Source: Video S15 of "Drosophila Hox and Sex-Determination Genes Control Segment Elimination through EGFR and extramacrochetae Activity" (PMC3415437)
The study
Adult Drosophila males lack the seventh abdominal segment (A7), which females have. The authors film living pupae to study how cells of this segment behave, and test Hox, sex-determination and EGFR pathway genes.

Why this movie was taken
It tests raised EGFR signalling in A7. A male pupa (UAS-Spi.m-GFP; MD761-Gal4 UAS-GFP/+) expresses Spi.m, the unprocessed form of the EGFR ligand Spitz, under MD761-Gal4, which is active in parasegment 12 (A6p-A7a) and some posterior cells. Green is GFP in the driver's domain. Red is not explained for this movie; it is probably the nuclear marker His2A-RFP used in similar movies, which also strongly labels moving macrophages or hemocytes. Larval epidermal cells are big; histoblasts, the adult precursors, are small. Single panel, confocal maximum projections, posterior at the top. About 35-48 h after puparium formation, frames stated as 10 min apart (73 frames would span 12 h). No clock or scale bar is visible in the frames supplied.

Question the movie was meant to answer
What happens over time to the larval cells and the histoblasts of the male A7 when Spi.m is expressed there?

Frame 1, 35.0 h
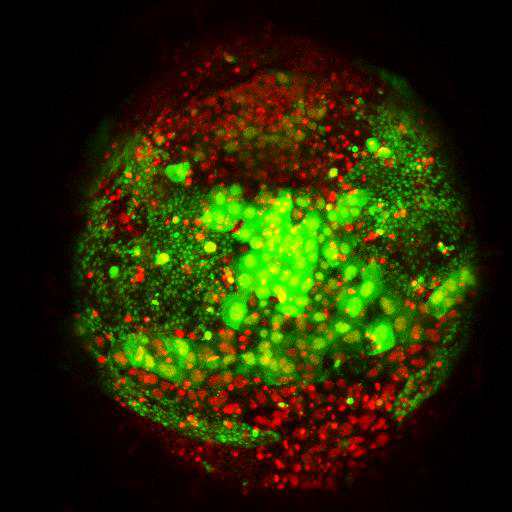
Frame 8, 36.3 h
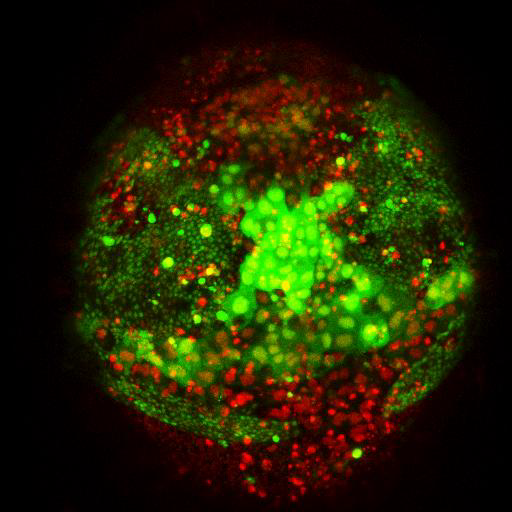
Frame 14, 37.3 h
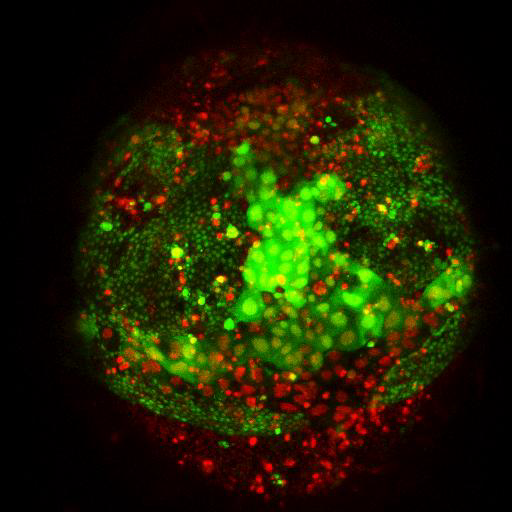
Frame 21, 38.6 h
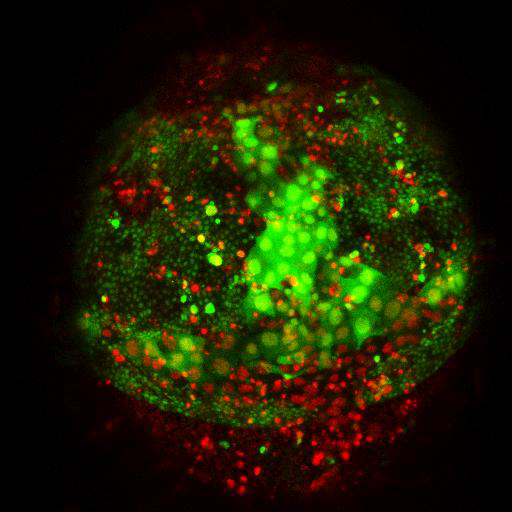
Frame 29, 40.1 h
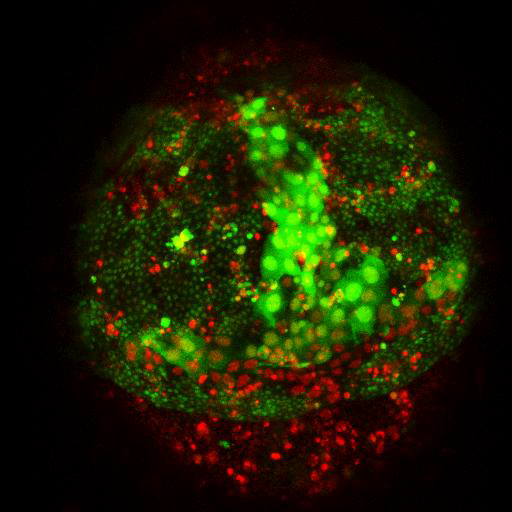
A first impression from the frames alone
Larval cells making extra Spitz precursor outlast their non-expressing anterior neighbours. Frames: many large GFP-negative nuclei anterior to the driver domain disappear by about 45 h and the anterior histoblast pair joins there, while a broad GFP-positive column remains. Comparison recorded in the earlier summary: in the same driver male without Spi.m, the GFP-positive A7 cells go first. Established knowledge: Spitz precursor needs processing, and EGFR activity favours survival in many Drosophila cells. Inference: the ligand protects producers or close neighbours over a short range, reversing the clearance order. Segment-specific timing or staging could contribute.

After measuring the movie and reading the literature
Growth-signal-making larval skin cells are cleared late
In the one filmed fly pupa of this kind, larval skin cells forced to make the precursor of a growth signal stay on the surface hours after the adult skin has closed over the segment in front of them; the paper itself reports the delay, and why it happens was not tested.

What was not tested comes first. No movie reports ERK or caspase activity, only one movie expresses Spi.m, and its unlabelled larval cells could not be counted because red macrophages mimic them. Cause and range of any protection therefore remain open. 

In males, A7 larval cells normally go early. In the one same-driver control, S8, green A7 area halves by about frame 19, while large unlabelled cells further forward are still visible by eye near frame 34. 

In the one Spi.m pupa, green area halves only around frames 37-43 at a fixed threshold, and 24-54% remains at frame 73, depending on correction for fading. A coherent column of large nucleated cells is still there at the end. The anterior histoblast arcs start about 113 px apart (by eye) and meet around frames 35-38 in a kymograph. So the anterior field closes while the labelled column remains. The first reader overstated one point: some unlabelled or dim larval nuclei touching the green cluster are still visible at frames 56-70. 

The delay is not a discovery. The legends of Fig. 5C and Video S15 say that larval cells take longer to be extruded, and Fig. 5C shows it. Only the comparison with the anterior neighbours goes unmentioned in the passages read. 

The survival reading is plausible. Activated EGFR in larval epidermal cells diminishes their elimination, EGFR loss accelerates it, and spi knock-down accelerates it mildly (PMC11472926). EGFR ligands of limited range also keep embryonic epidermis alive. 

Several results go against a strong claim. Myosin inhibition under the same driver also leaves A7 larval cells behind with an apparently free anterior midline, so the order is not specific to a survival ligand. The second Spi.m pupa, Fig. 5B', has closed its posterior A7 midline at 36 h while A6 larval cells remain. Receptor overexpression in S14 seems by eye to clear A7 first, which would argue against a nest-size effect, but my automatic count did not confirm this. The short-range idea rests on the last cells of a shrinking island, which must be neighbours anyway. 

Verdict: the delay is real in this pupa and already reported; the order relative to A6 is a small unremarked detail with n = 1; the EGFR-survival mechanism is inferred with support from later work. Staged siblings with an ERK reporter would decide.

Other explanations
1. Individual or staging difference, including delayed posterior morphogenesis or tilt (28%). For: one pupa, no clock, genitalia not visible and the dark-red posterior field still open at frame 1; Fig. 5B' differs at its nominal time. Against: the anterior field closes first within the same animal. 
2. Mechanical or indirect A7-specific delay (12%, may coexist). For: S7, myosin inhibition with the same driver, keeps 64% of its green area (28,578 to 18,321 px, threshold 80) over 31 frames while the anterior midline looks free of LECs; so the reversed order is not a signature of a survival ligand. Against: no mechanical readout here. 
3. Larger A7 nest alone. Against: S14 has a large nest and, by eye, no LEC retention. Caveat: automatic S14 counts did not show the A7 fall (7, 13, 13, 10, 9, 11, 9, 11; A6 5, 3, 5, 4, 3, 1, 2, 2) because bright A7 histoblasts are picked up, so S14 is visual evidence only. 
4. Display artefact. Partly true for cell counts; rejected as the whole cause because the anterior arcs visibly meet. 
5. GFP in debris: rejected, the column is a sheet of large nucleated cells.

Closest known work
PMC3415437 (source, opened): same movie, same delay; leaves out the within-animal order. PMC11472926 (Yuswan 2024, opened), nearest other paper: EGFR-lambda-top in LECs diminishes elimination, EGFR RNAi speeds it up, ERK declines, neighbours of dying LECs show ligand-dependent ERK pulses, Vein matters most and Spitz less; differs in driver (pnr), and no Spi.m gain of function in the passages read. PMC6231689 (Crossman 2018, opened): limited-range EGFR ligands including Spitz repress hid and keep embryonic epidermis alive; other stage and tissue. PMC2672598 (Ninov 2009, opened): spitz and dpERK in LECs and histoblasts, spi mutant histoblasts rescued only beside wild-type cells; proliferation, not LEC survival. Abstract only: PMC10108703, PMC13615693. Left as new: only the unremarked order, A6 before A7, in one pupa.

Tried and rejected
Blob counts of GFP-negative nuclei, with and without temporal median: macrophages dominate. Distance of GFP-negative nuclei from the domain as a range test: within 25 px 17, 5, 9, 7, 6, 4, uninformative. Percentile-adaptive green threshold: unstable in S8. Row widths of the column: noisy because it tilts. Automatic arc gap by threshold: failed, though the kymograph shows the closure. Automatic S14 A7 against A6 counts: did not confirm the order read by eye. S3 and S12 as order controls: LECs hidden.

